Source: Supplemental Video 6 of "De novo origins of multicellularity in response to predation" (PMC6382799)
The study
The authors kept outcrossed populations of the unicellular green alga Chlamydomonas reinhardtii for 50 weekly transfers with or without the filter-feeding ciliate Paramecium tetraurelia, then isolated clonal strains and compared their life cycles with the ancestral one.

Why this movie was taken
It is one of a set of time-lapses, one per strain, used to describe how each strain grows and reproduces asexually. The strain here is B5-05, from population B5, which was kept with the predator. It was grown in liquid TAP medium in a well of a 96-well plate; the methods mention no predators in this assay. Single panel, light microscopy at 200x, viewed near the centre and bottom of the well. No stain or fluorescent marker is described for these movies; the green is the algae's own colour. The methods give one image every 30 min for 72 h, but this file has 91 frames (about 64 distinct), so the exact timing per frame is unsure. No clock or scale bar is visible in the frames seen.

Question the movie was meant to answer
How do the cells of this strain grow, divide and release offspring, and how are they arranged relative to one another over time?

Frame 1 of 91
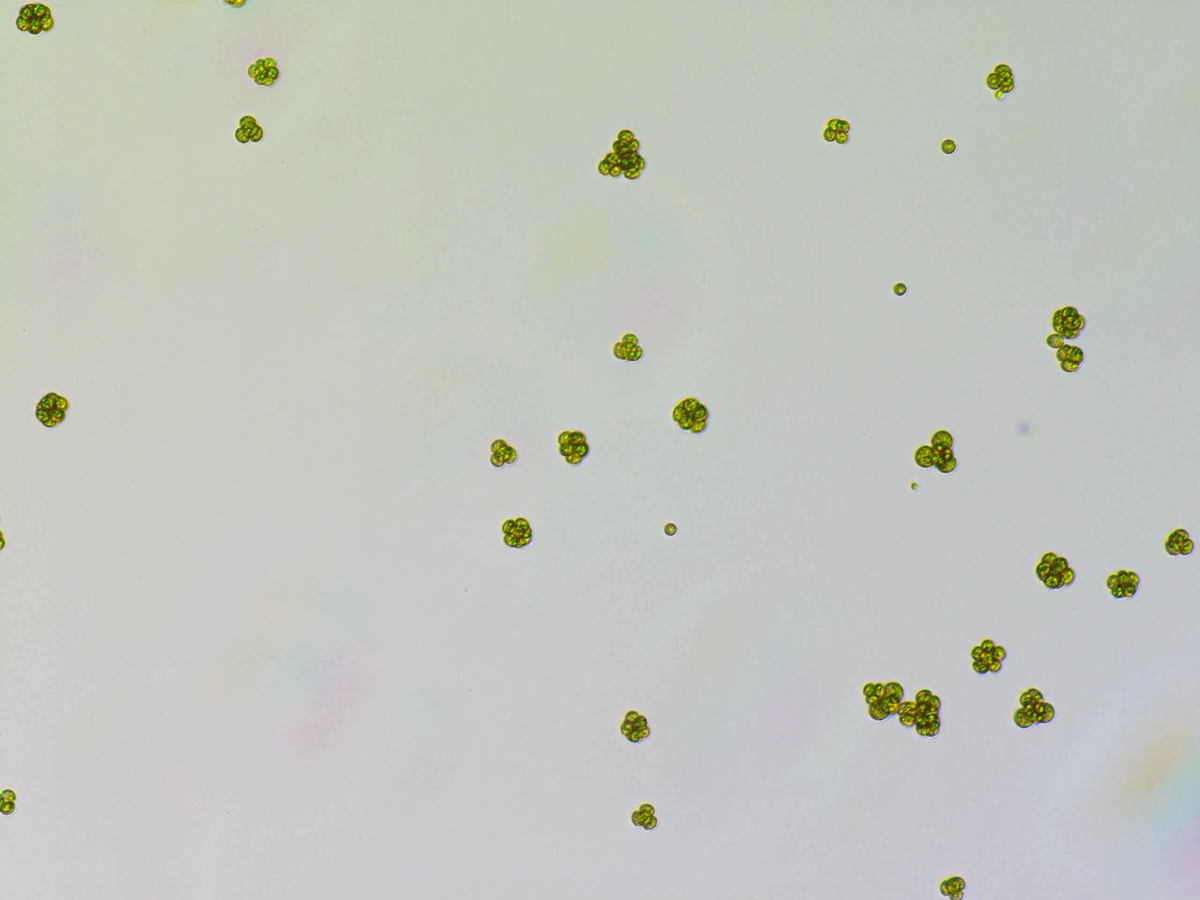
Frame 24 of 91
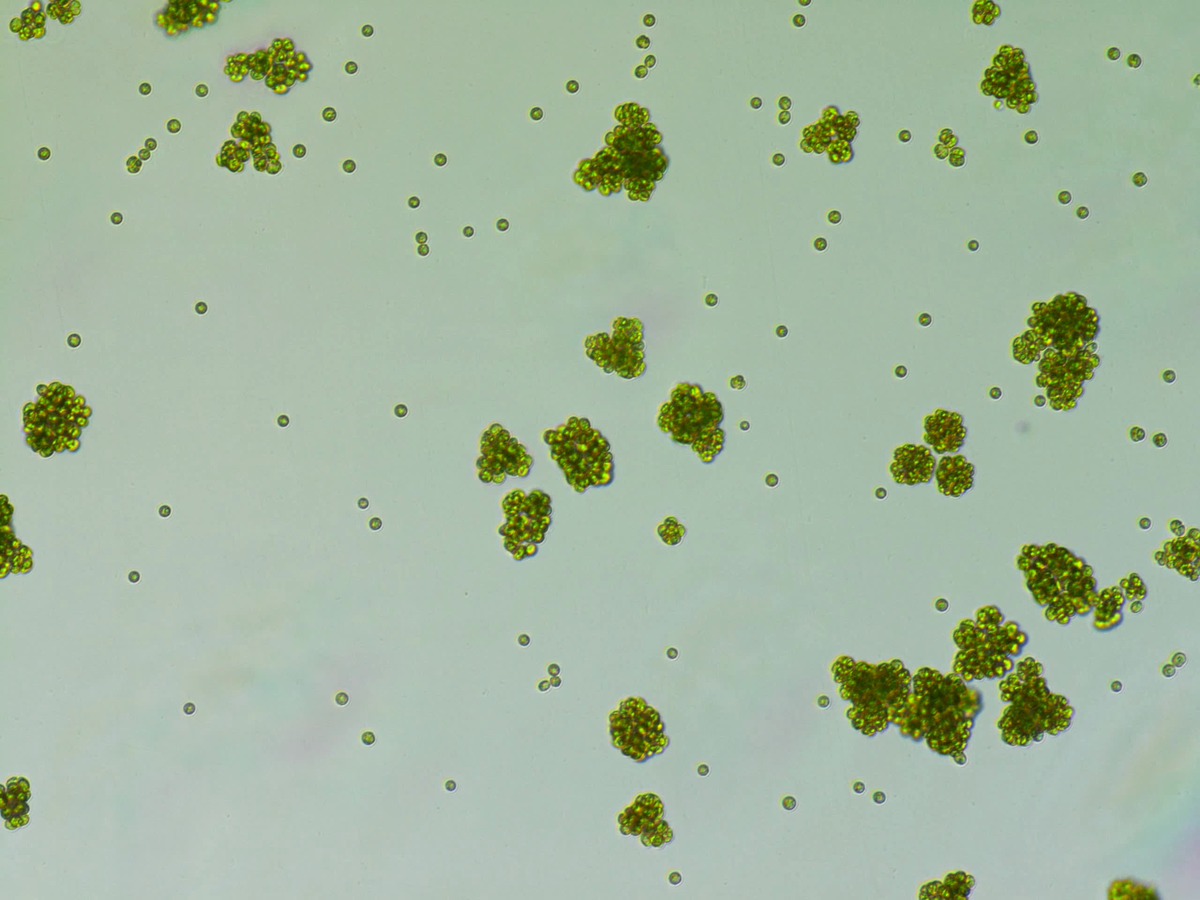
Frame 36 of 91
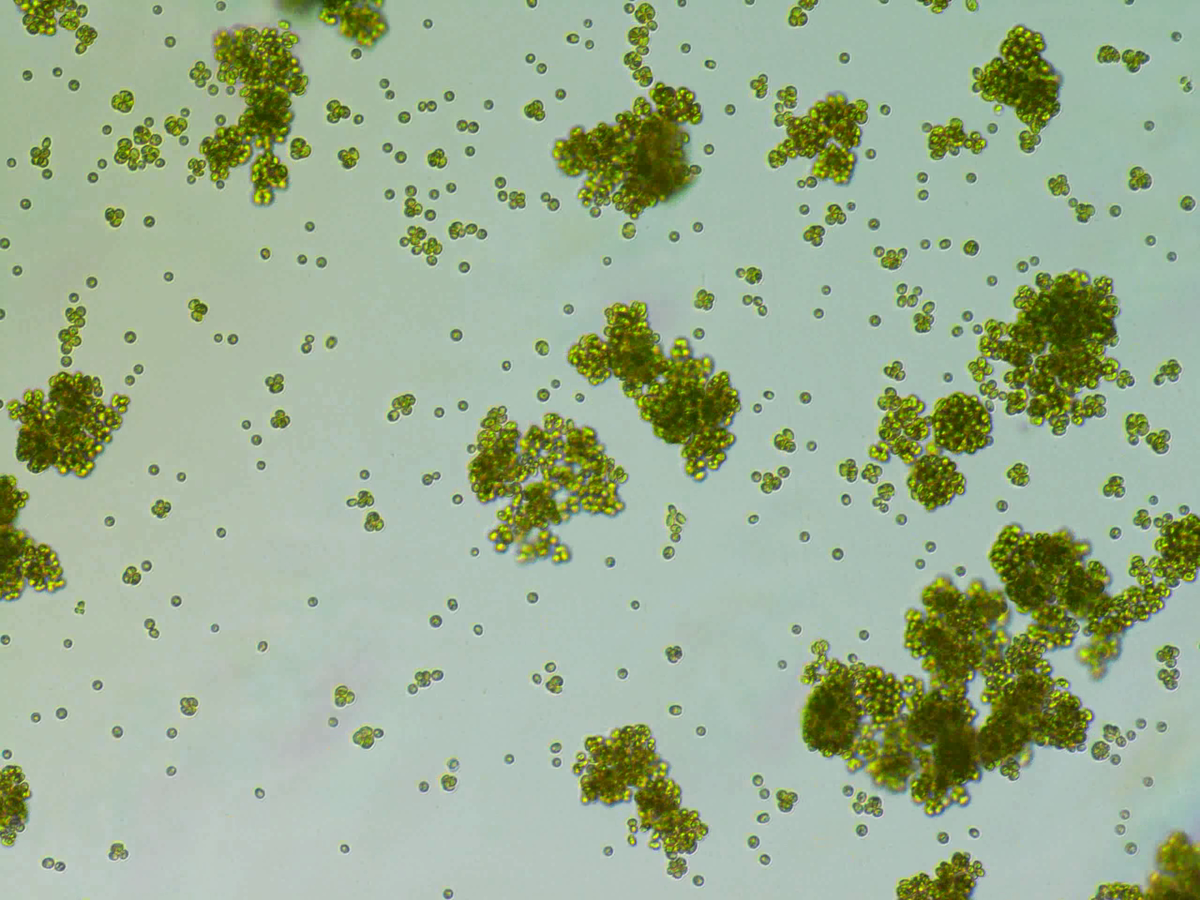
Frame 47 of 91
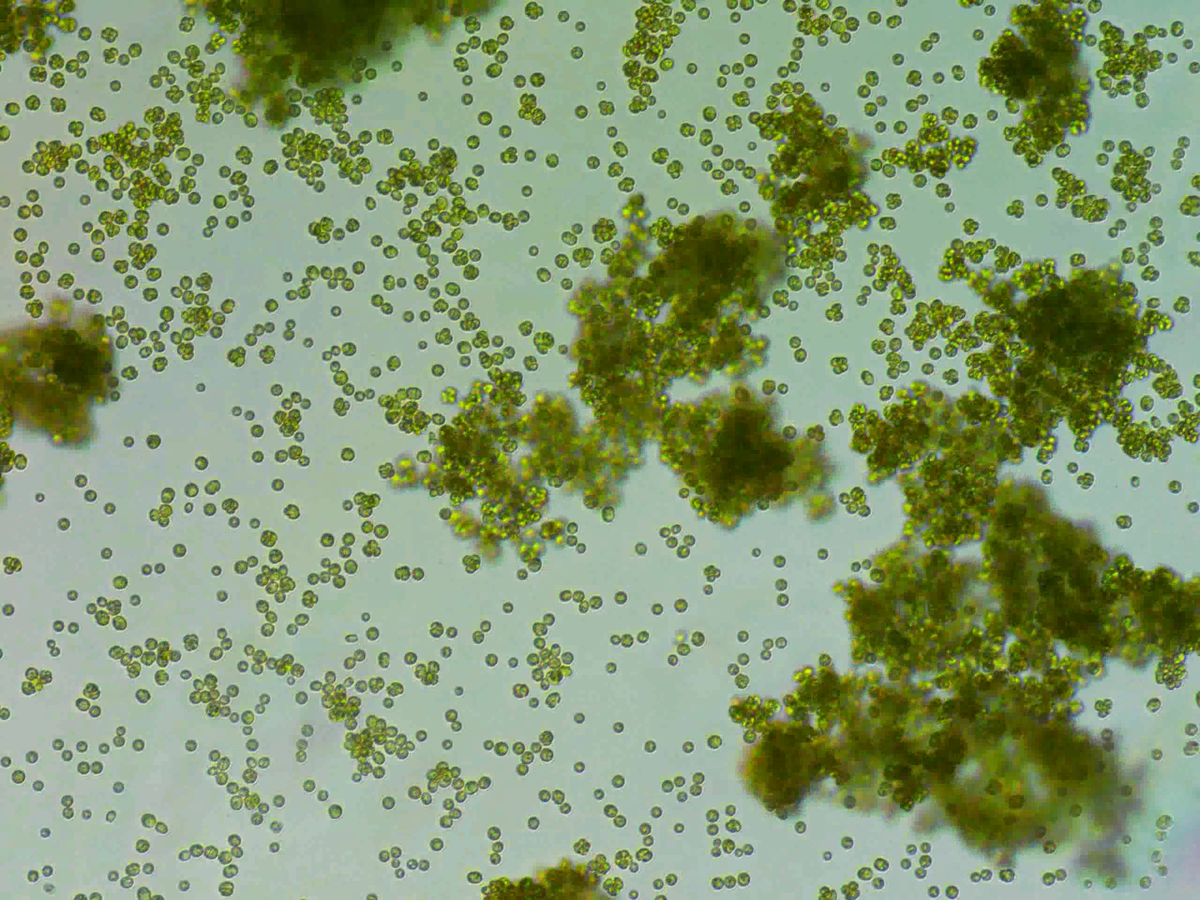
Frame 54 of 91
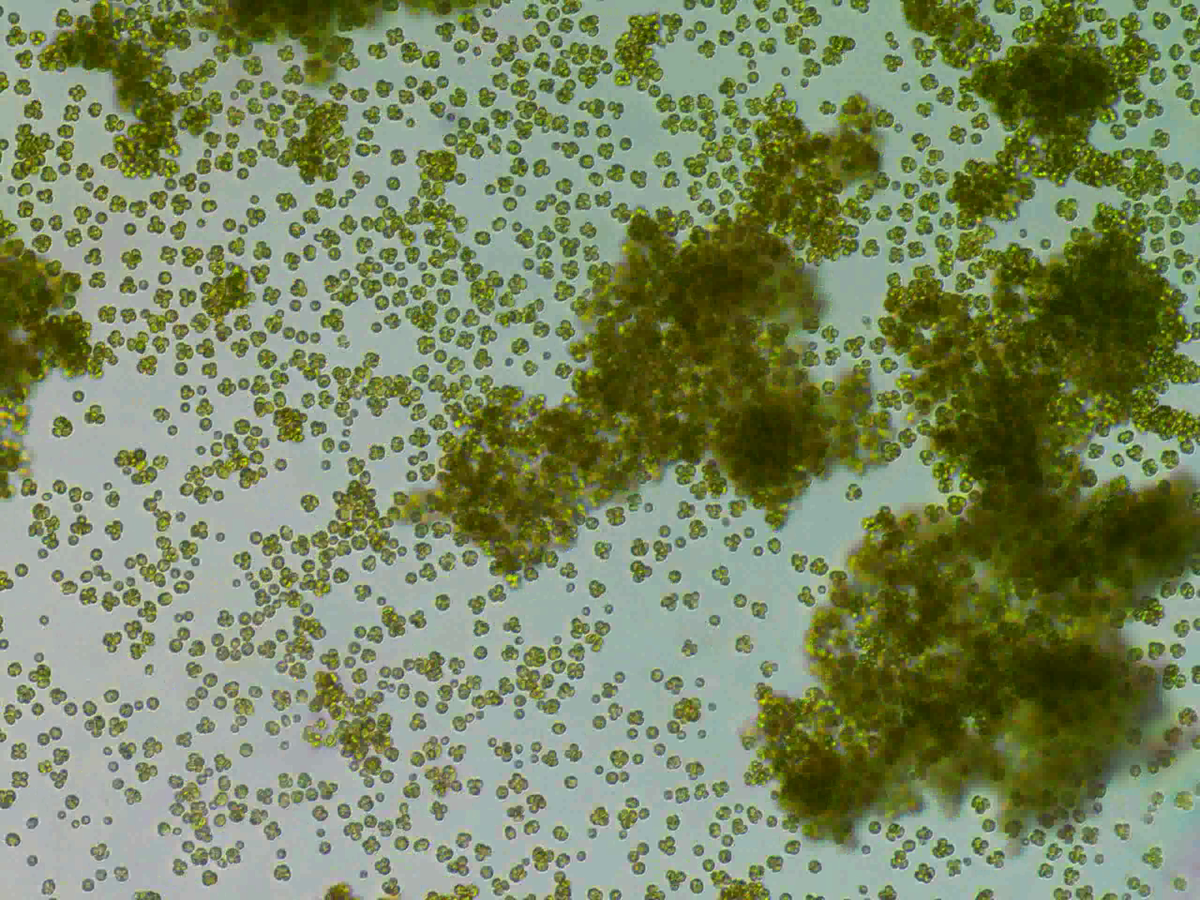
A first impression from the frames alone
Separate clusters loosen at the same time as small singles appear, suggesting a shared release signal. Seen: around frames 15-16 three sister rosettes draw apart, a right-edge group opens a pale centre, the upper-left group loosens, and the first settled singles appear. Around frames 34-37 a second set of clusters opens while smallest singles surge. The clusters involved differ in size and age and do not touch. Established: Chlamydomonas daughters normally secrete a hatching enzyme that digests the mother wall and can reach the medium. Inference: enzyme released by some broods may partly digest material holding neighbouring clusters, so a strain that retains daughters could still respond to a shared lytic signal. A light cue or cell-cycle synchrony could produce the same pattern.

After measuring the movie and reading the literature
Clumped algae release single cells in two bursts
Clumped algae release single cells in two bursts about 20 frames apart; waves also occur in three unicellular strains and most clumps stay shut in the first burst, so cells partly in step with one another are a likelier cause than a chemical shared between clumps, though no test here settles the cause.

The cause of the bursts is untested. Medium transfer, a known light schedule and replicate wells would be needed, and none is available here.

Chlamydomonas grows, divides several times inside the mother wall, then hatches. In B5-05 many daughters stay clustered. The first reader saw clusters loosen as singles appeared and proposed a shared enzyme.

The bursts are real. Small objects rise from 1-2 to about 50 between frames 13 and 18, decline, then rise from 19 to about 300 between frames 33 and 38, without a stage jump or splice at either onset.

Joint loosening is only partial. In wave 1 about 8 of 29 groups open and about 18 stay compact to frame 22, scored by eye. Wave 2 has clear cases at frames 34-36 but could not be counted.

Spatial tests decide little. Openers are no closer overall than chance (P=0.47), a test with 85% power against one source but 48% against three. Nearest openers are somewhat closer than chance (P=0.04, uncorrected), which goes against my reading. The time-distance test has 6-17% power and is discarded.

Division between the waves is seen. Area rises 3.96-fold from frame 16 to 36, enough for broods of four, and about 20 of 24 isolated singles followed from frame 26 become lobed broods by frames 35-36. Yet only about 3 of 24 clearly disperse by frame 38, and 13 of 37 tracks are lost in frames 34-38 for any reason. Most of the second burst therefore comes from parents I did not trace, probably clusters. That wave 2 as a whole is the next generation is an inference.

Three of five other movies opened, all of unicellular strains, also show waves, first starting within about 6 frames of this one. One has a late second wave, V5 is gradual and V2 could not be scored. Waves thus do not need persistent clusters. Shared dilution before imaging could set the timing, and so could light.

The paper reports single-celled propagules and their sizes, pooled over time, in Figures 2 and 4; Figures 1 and 3 add shape and cluster size. Enzyme action on neighbours was already suggested for a hatching mutant.

Conclusion: bursts confirmed, joint loosening partly confirmed, shared enzyme untested and not needed. Partial synchrony is my best reading, at about 65%. What is left as new is a description of release timing in one well.

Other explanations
1. Diffusible hatching enzyme loosening neighbours (about 12% as a contributor). For: separate groups open within 5 frames; nearest-neighbour P=0.04; trans-action suggested in print. Against: about 18 of 29 groups stay shut, several 60-110 px from openers; first openings come with, not after, the first settled singles; pair distance P=0.47, with 85% power against one source but 48% against three. Slow or well-wide spread, or action only on mature walls, is not excluded.
2. Light or temperature cue (about 20%, may combine with synchrony). For: first onsets within about 6 frames in 4 movies. Against: steady area growth and V4's late second wave; TAP contains acetate, so steady growth does not exclude a light cycle. Imaging light was not found in the text.
3. Mechanical opening by growth: fits rosettes drawing apart, does not set timing alone; untested.
4. Artefact: under 2%; no jump at either onset.

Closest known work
Nearest: PMC5607191 (opened at passages): fap265 hatching mutant; suggests late hatching may come from trans-activity of sporangin vesicles from neighbours. Same idea, as a hypothesis; no timed cluster opening. Left as new here: only a descriptive timing of two bursts and of which clusters open, in one well.
PMC6382799 (source, opened): same movie, no timing.
PMC2955706 (opened at passages): perfused single cells enter division after about 4.1-fold growth; no clusters.
PMC11638089 (opened, commentary): low metalloproteinase expression, slow hatching, palmelloids.
PMC5790280 (opened at passages): evolved colonies release single propagules at burst size.
PMC10977881: abstract only. PMC11852342: could not be opened.

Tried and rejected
Solidity tracking confuses opening with merging and landing swimmers, so strips were scored by eye. Time-distance test: power 6-17%, discarded. Tracking loss of singles is not proof of release. One of three spatial tests reached P=0.04, uncorrected, and goes against my reading. My earlier claim that wave 2 is wave 1's next generation is narrowed: division seen, release of most not seen. PMC5552174 was a wrong paper and PMC11852342 unavailable.

